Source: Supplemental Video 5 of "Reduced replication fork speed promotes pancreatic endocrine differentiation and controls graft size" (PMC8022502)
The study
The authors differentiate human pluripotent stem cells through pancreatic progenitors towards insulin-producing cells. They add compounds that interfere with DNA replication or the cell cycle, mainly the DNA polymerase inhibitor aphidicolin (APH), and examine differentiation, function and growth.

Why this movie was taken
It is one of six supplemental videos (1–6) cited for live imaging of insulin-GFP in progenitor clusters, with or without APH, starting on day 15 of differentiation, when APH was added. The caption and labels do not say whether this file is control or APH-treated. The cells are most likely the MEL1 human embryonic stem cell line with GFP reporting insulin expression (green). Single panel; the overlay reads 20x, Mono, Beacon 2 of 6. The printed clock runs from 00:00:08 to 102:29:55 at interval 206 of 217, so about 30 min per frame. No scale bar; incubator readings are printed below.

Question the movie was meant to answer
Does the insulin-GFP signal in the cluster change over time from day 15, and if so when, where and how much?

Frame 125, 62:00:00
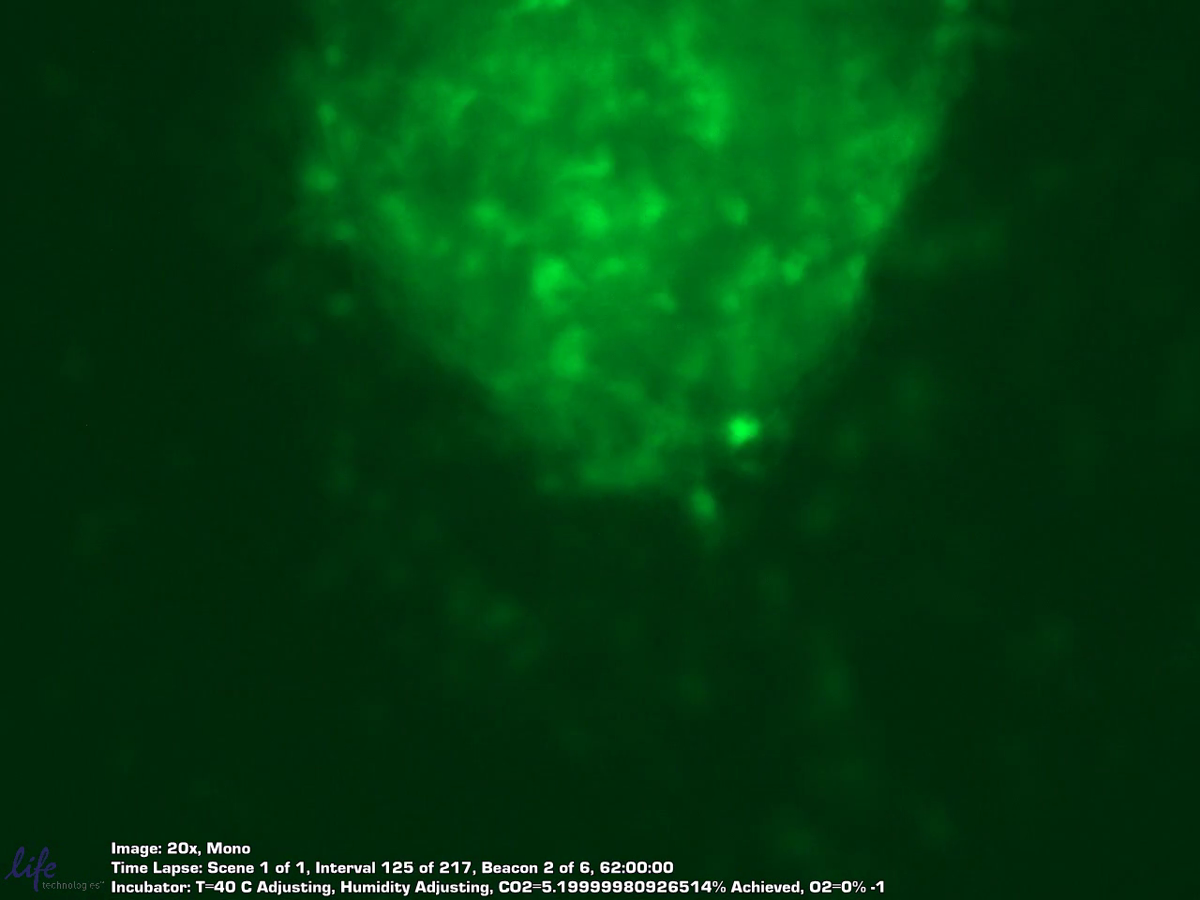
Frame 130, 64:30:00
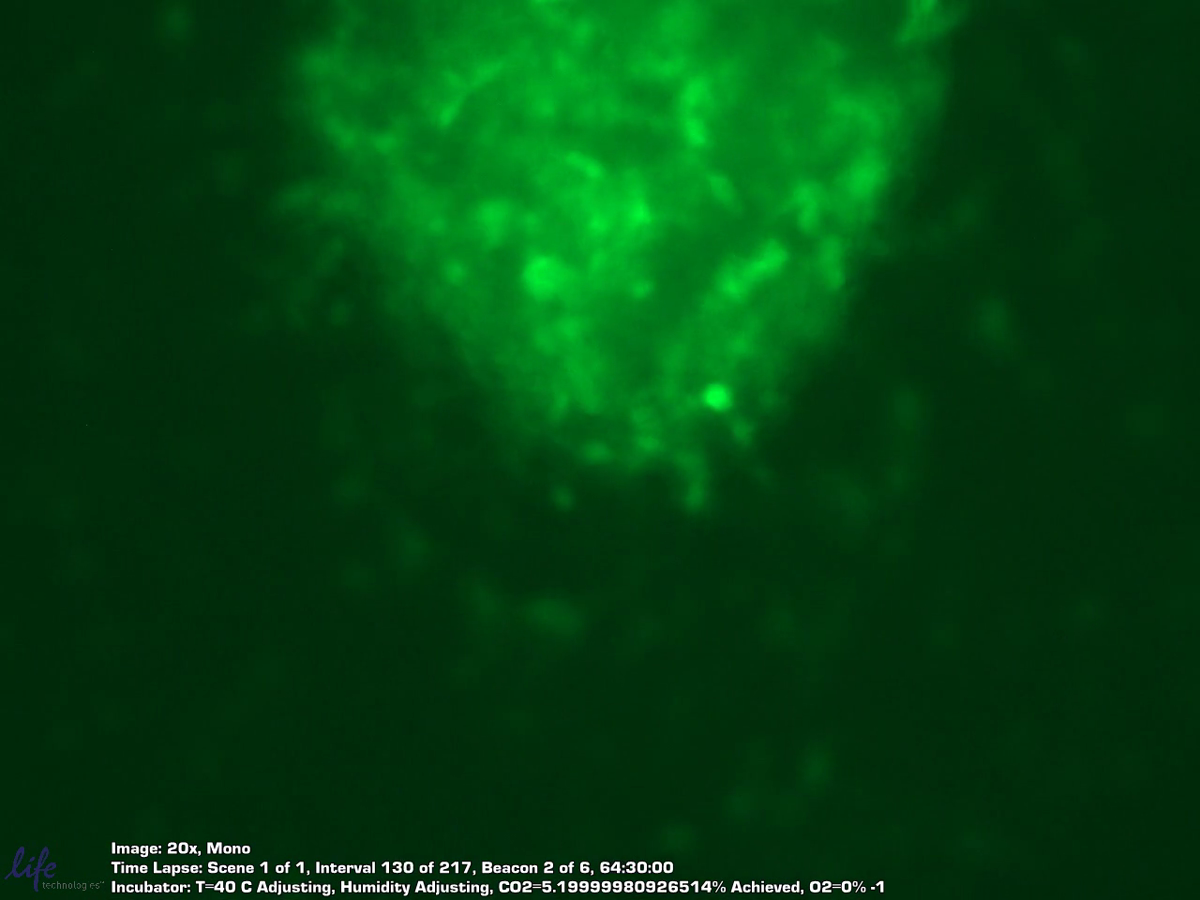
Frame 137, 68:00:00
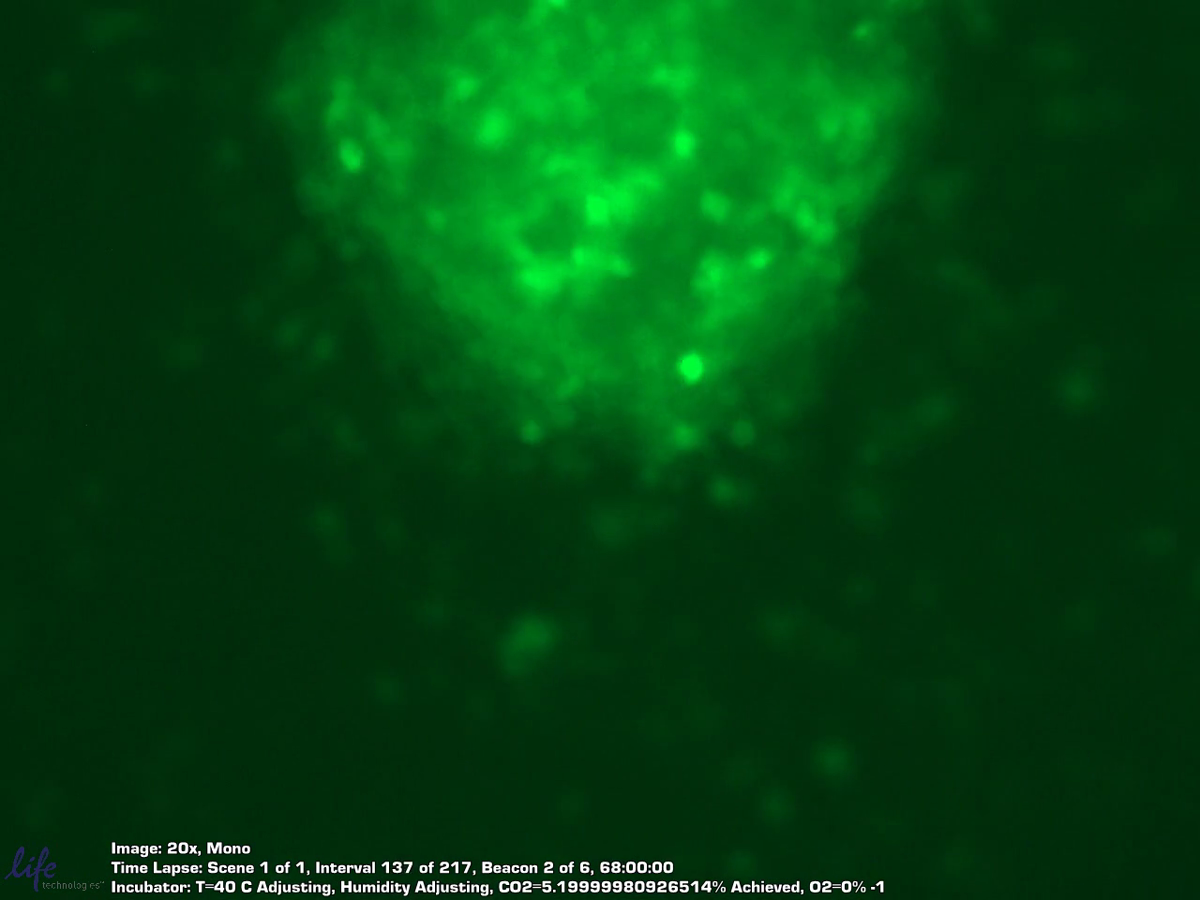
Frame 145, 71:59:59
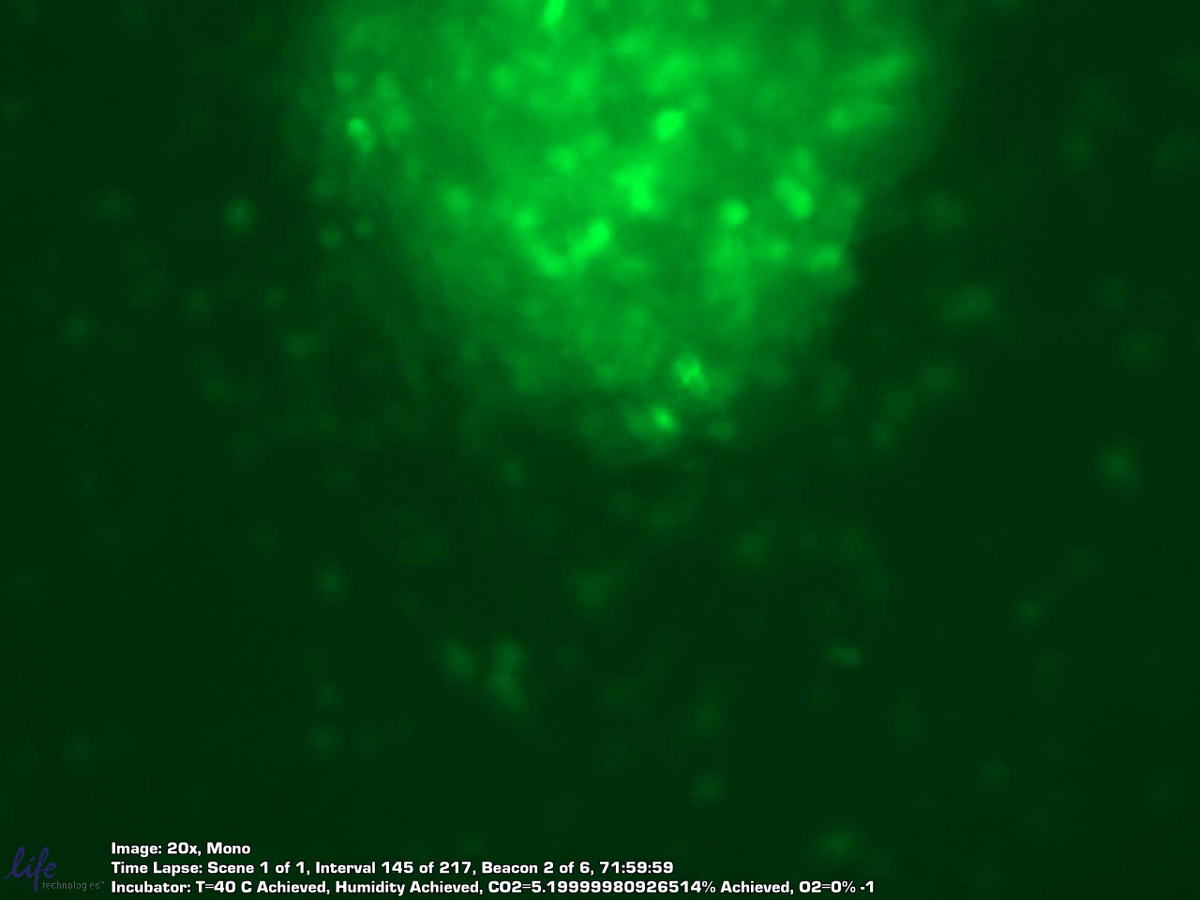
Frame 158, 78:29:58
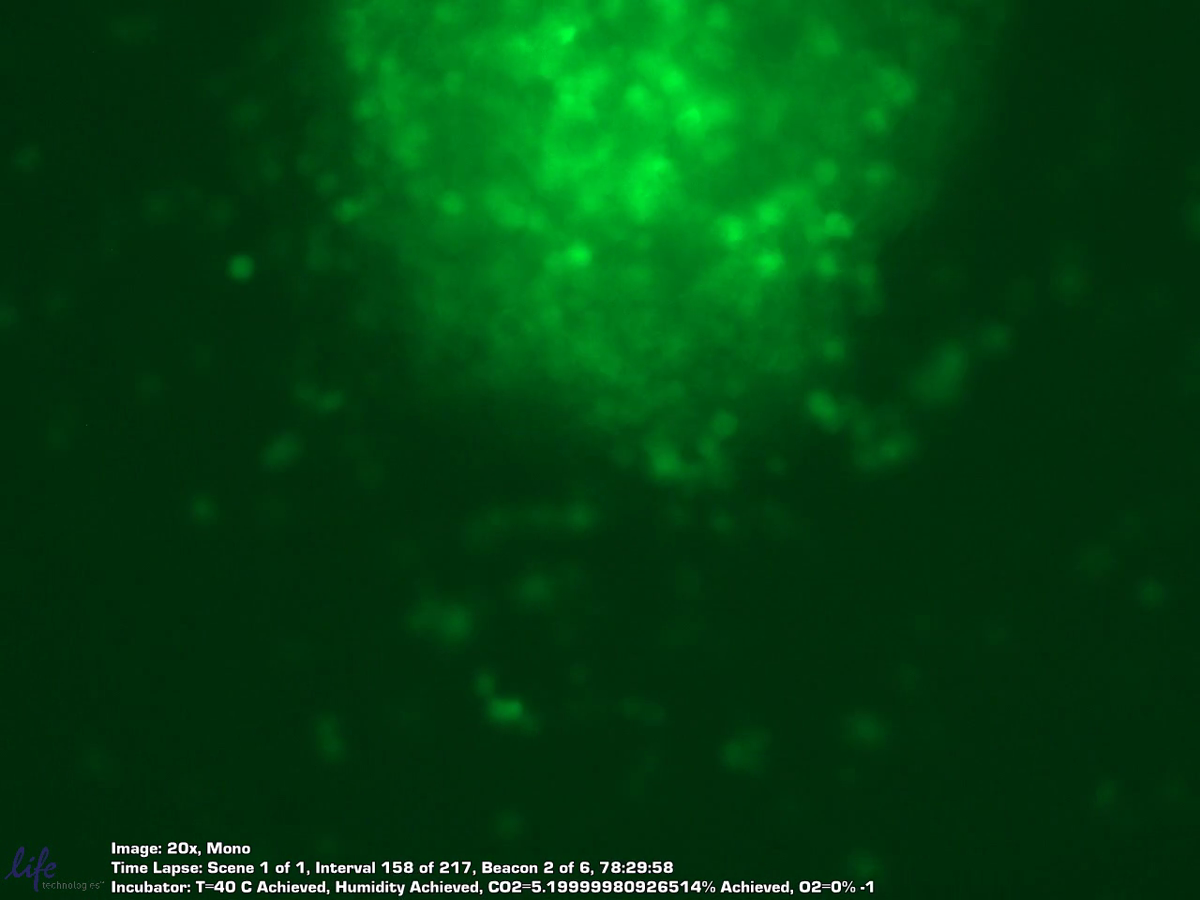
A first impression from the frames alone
Reporter accumulation stops abruptly near 68 h, just as the margin frays and cells round up. Seen: the measured core rises about 3 units per hour from 53.5 to 68 h, then is flat to 72 h and nearly flat to 78 h. The edge turns ragged from about 63.5 h and releases round cells by 68 h. Inference: exhaustion of competent progenitors should usually slow the rise gradually, so a sharp bend coinciding with lost cohesion suggests a tissue-state switch, such as stress, nutrient exhaustion or adhesion loss, that halts net GFP gain. The other five positions also topped out at about 62-68 h where GFP was bright enough to judge, which favours a shared cause. Commitment may therefore have been cut short rather than completed.

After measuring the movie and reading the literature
Insulin-reporter rise ends as cells round up
In all six movies from one microscope run, the glow of insulin-reporter cells stops rising within a five-hour span, close to a background shift shared by every position, and the cells round up and fade, which suggests failing culture conditions rather than a normal end to differentiation, although the cause was not tested.

What was not tested comes first: there is no viability dye, unimaged control well, or record of sample temperature, osmolality or light dose. The cause below is an inference.

The first reader saw something real. In Video 5 insulin-GFP climbs, stops, holds for about ten hours and fades to nothing. Integrated, background-subtracted GFP bends at 66.0 h (interval 65.5-66.5), two hours before the reader's figure. Clipping is too rare to explain it. Cells at the margin round up and leave over the same hours: spots outside the core go from 46 at 63-65 h to 108 at 72-77 h. Which comes first cannot be resolved.

All six positions bend, at 61.5-66.5 h, and all lose their GFP afterwards. Spots become rounder in six of six. Artificial blur reproduces part of this, up to about half, but not all. The bend is clearly abrupt in only three of six, and Videos 4 and 6 slow from 54.5 h. Videos 1-3 bend before Videos 4-6 without overlap, so timing is shared but not identical; labels are not given, and cluster size or well could explain the order. The six positions are one run, not six experiments.

Instrument traces point to the chamber. Cell-free background rises by 5-6 grey levels from 61.0-61.5 h in six of six positions and drops in all at 98.5 h. The printed temperature and humidity status changes at 62.5-63.0 h after 38 h of 'Adjusting'. The overlay prints 40 C; the supplement says 37 C and three days, while files run 108 h. Against a simple causal story, fitted rounding onset is before 61 h in several positions with wide intervals, and 'Achieved' also appeared while cells were healthy early on.

In ordinary cultures C-peptide-positive cells are abundant on day 20 in all three batches, with few TUNEL-positive cells. The collapse on the microscope is therefore unlikely to be the normal programme. Heat, drying, blue light and spent medium remain possible; blue-light injury is described as crossing an inflection point.

A shared stress halting net GFP gain is supported as the likeliest class. 'Commitment cut short' is untested, because GFP falls when cells are lost whether or not commitment was complete. The paper uses these movies for onset at 14 v 22 h, well before the bend, and does not report it. Sister wells fixed at 60 and 72 h, a temperature log and a death dye would decide.

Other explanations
1. Normal exhaustion of competent progenitors: about 5 %. For: Videos 4 and 6 slow gradually from 54.5 h, and a smooth curve fits as well or better in about half the movies. Against: signal then falls to background in 6 of 6, and day-20 ordinary cultures keep their C-peptide-positive cells.
2. Purely optical artefact (defocus, contraction, clipping): about 5 %. For: contrast falls after 68.5 h and blur can mimic up to about half the roundness rise; the main cluster contracts toward the top edge. Against: clipping at most 0.15 %, integrated GFP bends, and individual cells visibly round in the sparse positions.
3. Cell-intrinsic tissue-state switch such as adhesion loss with maturation: about 5 %. Against: shared bend within 5 h, near an instrument-wide background shift.
4. Aphidicolin toxicity or another treatment effect as main cause: about 5 %. Treatment labels are not given; Videos 1-3 are dimmer and presumably control. They bend earlier and lose half their GFP earlier (74.5-77.5 h) than Videos 4-6 (83-87 h). The collapse is in 6 of 6, so the drug cannot be its sole cause; whether treatment changes its timing is confounded with cluster size and well.
Heat, drying, phototoxicity and nutrient loss cannot be separated.

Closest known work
PMC8718804 (opened, passages; nearest for mechanism class): GFP-expressing PC3 cells in 96-well format under blue light; proposes an inflection point followed by loss of function and death. Same: repeated blue excitation and a threshold-like decline. Differs: cell type, 24 h, motility readout, no insulin reporter.
PMC8022502 (source; opened): same movies; reports onset only.
PMC11350089 (opened, passages): INS-eGFP stem-cell islets imaged live in microwells; no continuous rise-and-stop seen in those passages.
PMC8599335 (opened; keywords gave no match): INS-mCherry reporter lines.
PMC10858865, PMC11362064 (not opened; abstracts): long imaging needs stable temperature, pH and humidity.
Left as new: only the description of when and how these six positions fail, which is a quality-control point rather than new biology.

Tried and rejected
My first reading that rounding precedes the GFP bend in the main movie: withdrawn, since windowed roundness does not rise clearly until 65-68 h. 'Abrupt' as general: narrowed to 3 of 6. Strict synchrony: narrowed to a 61.5-66.5 h span with Videos 1-3 earlier. Outside-core spots as a clean fraying marker: in Videos 1-3 they already climb from about 45 h. Frame-to-frame pattern correlation: no consistent change. Clipping: rejected. Repeated frames: none in the main movie; a few very small differences elsewhere, the smallest at frames 203-215 in dim late footage. Blur control: explains part, not all, of rounding up to the sigma tested. Medium change as cause of the background step: not favoured, because the rise takes hours, lasts 37 h and ends sharply. Daily blips at 54, 78, 102 h: no clear roundness increase after 54 h in 5 of 6 or more, but GFP slope changes at 54.5 h in Videos 4 and 6. First roundness script failed and was rewritten. Heat-and-islets search gave nothing relevant.

